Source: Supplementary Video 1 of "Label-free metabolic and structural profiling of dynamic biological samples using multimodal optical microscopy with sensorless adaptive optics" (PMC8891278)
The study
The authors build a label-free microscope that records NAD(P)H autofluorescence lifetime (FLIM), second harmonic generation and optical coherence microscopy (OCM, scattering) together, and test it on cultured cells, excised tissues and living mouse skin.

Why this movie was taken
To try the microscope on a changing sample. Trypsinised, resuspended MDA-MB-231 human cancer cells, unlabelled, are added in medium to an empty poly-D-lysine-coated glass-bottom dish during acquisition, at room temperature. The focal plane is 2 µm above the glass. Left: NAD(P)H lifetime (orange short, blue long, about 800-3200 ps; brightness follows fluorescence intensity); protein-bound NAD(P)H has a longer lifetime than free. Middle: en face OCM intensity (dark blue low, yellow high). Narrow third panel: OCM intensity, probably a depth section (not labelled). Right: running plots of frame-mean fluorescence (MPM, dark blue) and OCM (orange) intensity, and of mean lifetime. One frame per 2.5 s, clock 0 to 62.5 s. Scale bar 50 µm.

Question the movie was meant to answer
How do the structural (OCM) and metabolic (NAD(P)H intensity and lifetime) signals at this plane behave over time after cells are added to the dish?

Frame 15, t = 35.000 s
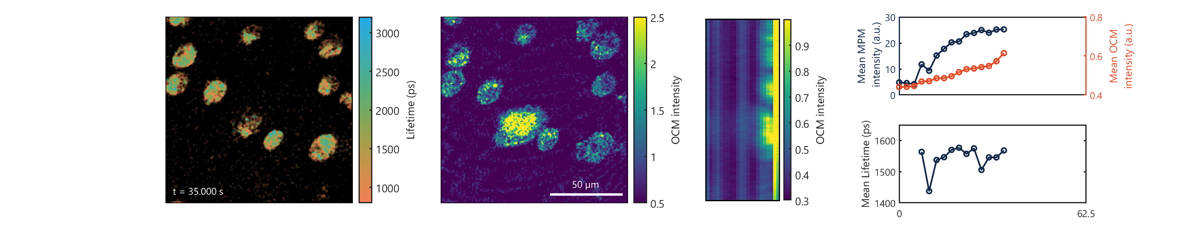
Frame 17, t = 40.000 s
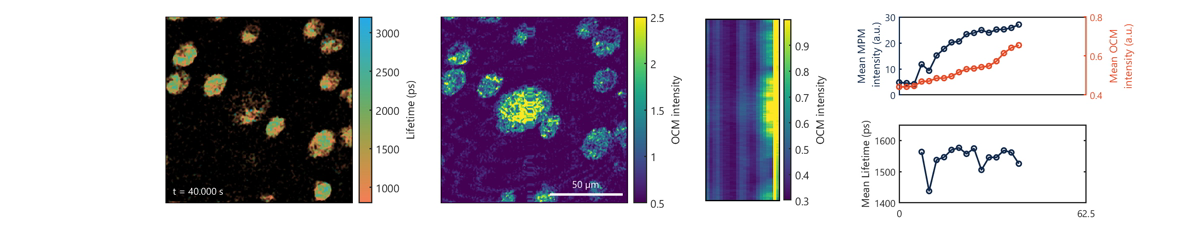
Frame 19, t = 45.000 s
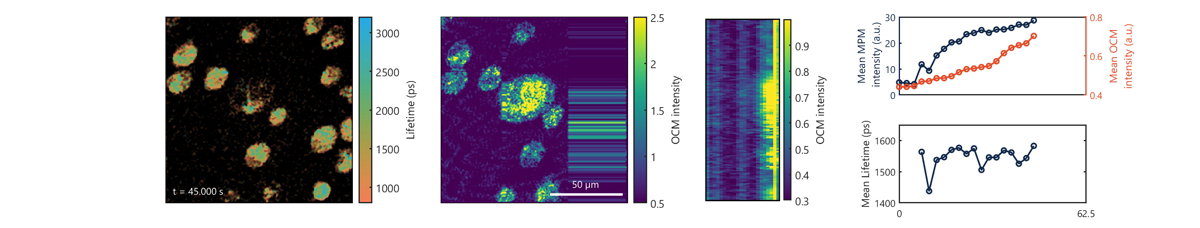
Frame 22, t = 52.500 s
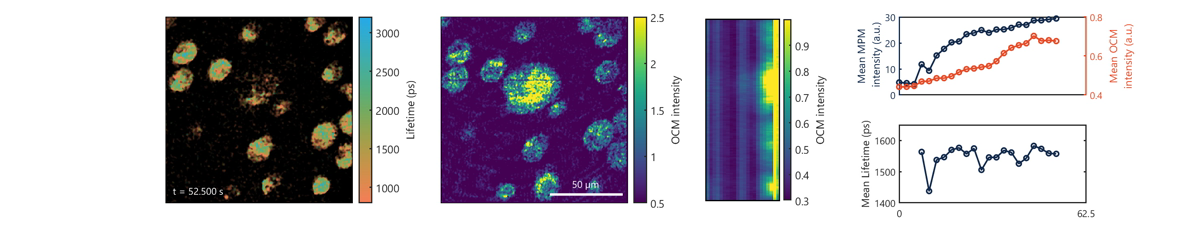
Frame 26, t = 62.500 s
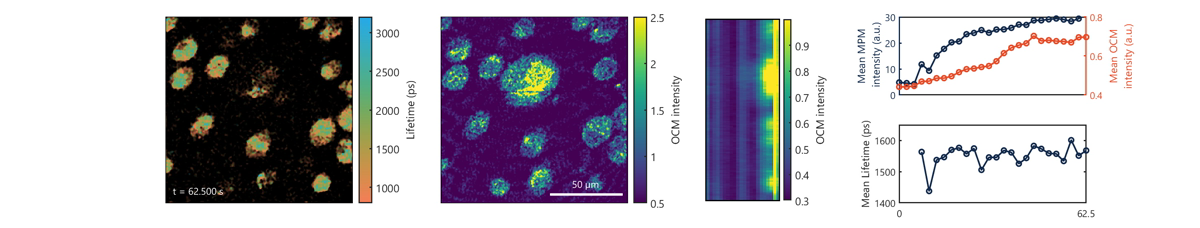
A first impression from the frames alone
Large body scatters very strongly, but its NAD(P)H is confined to one cell-sized patch on its trailing side plus a faint mesh. Seen: the body enters at 32.5 s, its OCM core saturates by 35 s, and it never fills with NAD(P)H in 30 s, whereas ordinary arrivals fill in about 2.5 s. The remaining NAD(P)H is not uniform. A brighter patch, about as wide as one ordinary cell, stays on the trailing side with some longer-lifetime pixels, and the rest is a faint mesh that looks hollow around 40-47.5 s. Inference: the unequal contents suit a clump with one intact cell among NAD(P)H-poor ones, or a giant cell whose large nucleus excludes NAD(P)H. A dying cell that leaked cofactor but kept dense, scattering contents is a third option. Being mostly above the thinner fluorescence slice could also give this pattern, but then the body should fill as it sinks, and it does not.

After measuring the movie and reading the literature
One large settling body shows little NAD(P)H glow
Among cancer cells settling onto glass, one large body scatters light more strongly than its neighbours but shows NAD(P)H, a natural sign of metabolism, over a quarter of its area or less; this movie cannot tell whether it is mostly damaged cells or simply sits too high for the fluorescence slice.

The movie cannot show why this body is dim: there is no z-stack, viability dye or nuclear dye, and Video 2's stage read-out is uninformative. What follows concerns one body.

That body, about 37 um across, settles at 32.5 s. It scatters more strongly on average than every other scored object, yet NAD(P)H covers only 0.11-0.26 of its footprint at frames 18, 21, 24 and 26. In the same frames 10/12, 13/14, 13/14 and 13/15 other objects reach 0.6 or more. The gap holds across thresholds. The observation is real.

Its details are less secure. The patch is not trailing at first; it begins near the centre, moves 5-8 um towards the trailing side and shrinks. NAD(P)H does not just fail to fill: it falls by over a third after frame 19 while scattering is steady. No hollow centre or lifetime difference was found. The companion disappears from both channels while other cells remain, so for that cell bleaching and global focus drift are unlikely; it left the plane. Rolling or lifting would fit, but was not measured.

Two explanations are nearly level. The body may be mostly dead or damaged cells with an intact cell attached. Or it may be healthy, rounded and slightly raised, so the fluorescence plane cuts only its base. Geometry with assumed radii leans to the first: the plane that cuts ordinary cells so widely should cut about 320-500 um2 of this body, unless it hovers about 2 um higher. The first reader rejected sectioning because the body never fills as it sinks; it need not sink.

Other bodies help only partly. One or two smaller bodies here are also NAD(P)H-poor, and up to two small bodies in Video 2 scatter strongly and glow weakly, although rounded bodies may also sit high. Against a general rule, scattering brightness did not predict NAD(P)H cover among the other objects in any of four frames, and the lower-left body's scattering is ordinary. A giant cell is unlikely, about 5%.

The paper prints the mismatch in Fig. 2a and the divergent traces in Fig. 2b without discussing this body; Figs 4 and 5 do not show it, and Supplementary Figs 1 and 8 could not be opened. The nearest other paper opened, PMC12384366, shows strong scattering in necrotic cells without NAD(P)H. I put an NAD(P)H-poor clump at about 42% and sectioning at 40%: effectively undecided, and of modest interest.

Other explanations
1. Sectioning: a healthy rounded mass mostly above the fluorescence plane, about 40%. FOR: as the companion leaves, FLIM falls slightly ahead of OCM, and in arrivals a and b OCM leads; central early patch; a sphere of radius 18.5 um cut 1-1.5 um above its base gives 113-167 um2, as seen. AGAINST: ordinary cells cut at 130-190 um2 imply a plane about 3-5 um up (assumed radius 8.2 um), where the body should show about 320-500 um2; but a hover of about 2 um rescues it. In arrivals c, e and f FLIM was level with or ahead of OCM at first sighting, so a fixed slice offset is not consistent. The first reader's refutation ('it should fill as it sinks') fails: it need not sink further. Rounded bodies in Video 2 could also sit high.
2. Giant cell with a large NAD(P)H-free nucleus, about 5%. AGAINST: no consistent dark centre or bright rim. Not tested with a nuclear dye.
3. Debris, DNA gel or non-cell particle with a trapped cell, about 10%. Not separable.
4. Bleaching, focus drift, display artefact, about 3%. Reference cells stay bright; the companion loses OCM as well; glitches in frames 19 and 25 are brief. Attenuation by the body is untestable: the text searched does not state inverted or upright.

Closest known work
Nearest opened: PMC8891278, the source: same body printed in Fig. 2a, not discussed. Nearest other: PMC12384366 (passages read), FF-OCT of ethanol-killed HeLa cells: same, strong scattering and loss of adhesion in necrosis; differs, no NAD(P)H, adherent cells, death known. PMC11177118 (passages read): NAD(P)H/FAD FLIM against propidium iodide in tumour fragments; no OCM. PMC11354328 (passages read): giant MDA-MB-231 cells, body size 1.33-fold; no autofluorescence. PMC10733979 (searched within): nothing on this pairing in the passages returned. Left as new: only the description of this one printed body (cover measured over time, patch drift, companion loss). Nine literature searches found no match; a limited search.

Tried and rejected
Went against the reading: OCM brightness against NAD(P)H cover, no correlation in 4 of 4 frames; hollow centre, negative; lifetime difference, negative; OCM leading FLIM on arrival, inconsistent, and too coarse because cells can sink micrometres in 2.5 s.
Errors found: FLIM mask over the clock cut the lower-left body; only its a check values are used. It counts as the low object in a check at frames 18-24, so those cover values are too low. First Video 2 overlay had wrong panel bounds, replaced in a check. Scale-bar objects in a check discarded. Depth panel: body signal extends farther from the glass, but with no axis scale height was not computed. Frame 17 patch and frame 19 companion values unreliable.

